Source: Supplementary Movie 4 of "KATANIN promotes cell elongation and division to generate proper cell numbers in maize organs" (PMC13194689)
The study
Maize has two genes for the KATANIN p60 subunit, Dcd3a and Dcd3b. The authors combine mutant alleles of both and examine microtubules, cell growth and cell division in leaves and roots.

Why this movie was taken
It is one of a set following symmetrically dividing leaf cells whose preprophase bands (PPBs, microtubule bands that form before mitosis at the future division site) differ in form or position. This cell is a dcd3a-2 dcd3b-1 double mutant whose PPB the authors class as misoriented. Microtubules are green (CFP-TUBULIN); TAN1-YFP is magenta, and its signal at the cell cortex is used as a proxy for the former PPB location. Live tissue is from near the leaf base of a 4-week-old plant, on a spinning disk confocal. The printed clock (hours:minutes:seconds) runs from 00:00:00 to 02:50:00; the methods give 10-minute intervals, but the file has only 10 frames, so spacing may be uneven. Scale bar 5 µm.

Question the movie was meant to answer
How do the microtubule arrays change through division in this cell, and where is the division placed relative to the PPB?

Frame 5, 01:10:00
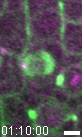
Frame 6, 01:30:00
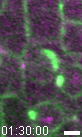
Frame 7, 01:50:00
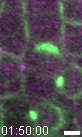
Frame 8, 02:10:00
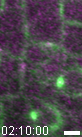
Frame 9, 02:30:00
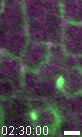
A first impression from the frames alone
The curved wall may record the phragmoplast's turning path. Seen: the remaining phragmoplast block turns steadily. Its long axis is near-vertical at 01:10, oblique at 01:30 and close to parallel with the end wall at 01:50, while its midpoint moves first outward and then up to the cell end. Established: phragmoplast microtubules lie roughly perpendicular to the cell plate, so in section the plate passes through the middle of the block, across its long axis. Inference: the 7-8 µm arc is then the microtubule axis, not the plate line. Its successive midpoints (by eye about 1-1.5 µm or less from the later tubulin boundary) trace the final wall. This largely removes the puzzle in the notes of a boundary lying inside the arc's path and needs little straightening. It also means the leading edge first grew nearly transversely and then turned by most of a right angle toward the original end site. Such a late turn suggests cortical guidance acting on a single free edge.

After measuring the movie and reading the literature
New cell wall follows the phragmoplast's turning path
In one maize katanin-mutant cell, the structure that builds the new wall first pointed almost straight across and then turned about 60-65 degrees up to the second marked site, and the curved wall left behind roughly follows the path of its middle.

What cannot be tested comes first: this is one cell in one optical section every 20 minutes, with no plate dye and no second misoriented-PPB movie. The path can be measured; its cause cannot.

A phragmoplast builds the new wall outward, with microtubules standing across the plate. In section the plate should therefore cross the middle of each bright block. The block's long axis tilts from vertical by about 12° at 01:10, 33° at 01:30 and 76° at 01:50, at all three thresholds, while drift is at most 0.5 µm. The later boundary is a clear ridge joining both TAN1 sites, 13.5 µm long for an 11 µm chord. The right-hand midpoints lie about 0.7, 1.3 and 0.1 µm from it, and the left block's 0.9-1.6 µm; block ends lie 1.2-5.2 µm away. A tubulin dip crosses the middle of the block, clear in two frames and shallow at 01:50, as in Movies 1 and 3. In Movies 1-3, 11 of 11 intact blocks have midpoints 0.08-1.12 µm from the final wall. The arc is thus most likely the microtubule axis, not the plate.

Some measurements went the other way. At 01:30 the wall is 1.3 µm inside the midpoint and about 45° steeper than the block predicts, a larger angle error than in controls (up to 30°). One Movie 2 block split at a higher threshold, its pieces 1.3-1.9 µm off the wall. The wall is an approximate record: it straightened a little, or a turn fell between frames.

Why it bends is inference. The prophase ring is centred only 1.0-1.3 µm off the line between the TAN1 sites, the spindle 2.6-3.3 µm, and the leading edge 4.3-4.5 µm at 01:10 and 01:30; it closes to about 1 µm at 01:50. A plate that starts off that line and ends at both sites must bend. Cortical guidance of the free edge fits, but nuclear position, cell shape or a changing section through a 3D ring remain open.

The paper reports that misoriented PPBs give curved divisions positioned like the PPB (n=11), with no guidance defect (0/48), and shows this cell in Fig. 5g without the 01:30 and 01:50 frames. I did not find the path described. Komis et al. 2017, opened, described off-plane spindles and phragmoplasts in Arabidopsis katanin mutants being rectified once one end tethers. Maize phragmoplasts are known to return to TAN1-marked sites. What remains new is small: in this one cell the free edge corrects late, leaving a curved wall. Three-dimensional imaging with a plate dye every 2-3 minutes in several misoriented cells would settle it.

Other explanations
1. Plate along the arc's length (about 4%). Against: midzone dip at mid-block, ends 1.2-5.2 µm from the wall.
2. A 3D ring whose in-focus part changes, so that no single edge truly turned (about 25% as source of the motion). For: single section, and the left block is gone by 01:30. Against: block bright with similar integrated signal at 01:30 and 01:50 (29k and 27k). This does not decide it. It is the first reader's refuter and could not be run without z data; midpoints in section would mark the plate either way.
3. The late boundary is perinuclear microtubules (about 8%). For: it wraps the daughter nucleus. Against: it ends at both TAN1 sites, persists in f9-f10 and resembles new-wall labelling in Movies 1-3.
4. Turn set by nuclear position or cell shape, not cortical guidance (about 40% as cause). Untested; the displaced spindle makes it plausible.
5. Drift: excluded.

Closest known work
PMC5443160 (Komis 2017, opened), nearest. Same: katanin mutant, spindle and phragmoplast off the PPB plane, one end tethers at the PPB site and the rest is rectified. Differs: Arabidopsis ktn1-2; rotation precedes tethering and the edge then 'strictly follows' the PPB plane. Left as new: in this one maize cell the free edge is still 4.4-4.5 µm off the line between sites after the left end is there, and turns late, leaving a curved wall.
PMC11234383 (Uyehara 2024, opened). Same: maize TAN1/tubulin time-lapse, phragmoplasts that 'return to the division site'. Differs: dcd1 subsidiary mother cells.
PMC13615675 (opened at passages). Same: maize katanin mutants; notes subsidiary mother cell divisions are highly curved. Differs: asymmetric divisions, incomplete PPBs.
PMC4171706 (opened). Same: steering of phragmoplast expansion to the cortical site. Differs: mainly moss, also BY-2 tobacco.
PMC10291019 (OPAQUE1 commentary, opened). Same: late phragmoplast guidance in maize. Differs: o1 mutant misguided after contact.
PMC10118269: tried, not available.

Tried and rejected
Drift, duplicate frames, saturation as causes. Plate along the arc. Mistraced boundary: a path with no waypoint gives the same line within about 3 px. Upper TAN1 arising only after contact: present at 0:00-0:10 and in Fig. 5g at 0:40, though weak mid-movie. Exact perpendicular growth with no straightening: rejected at 01:30. A large displacement already in prophase: the prophase ring centre is only 1.0-1.3 µm off the line. Not runnable: plate dye, z-stacks, comet direction, a second misoriented cell.

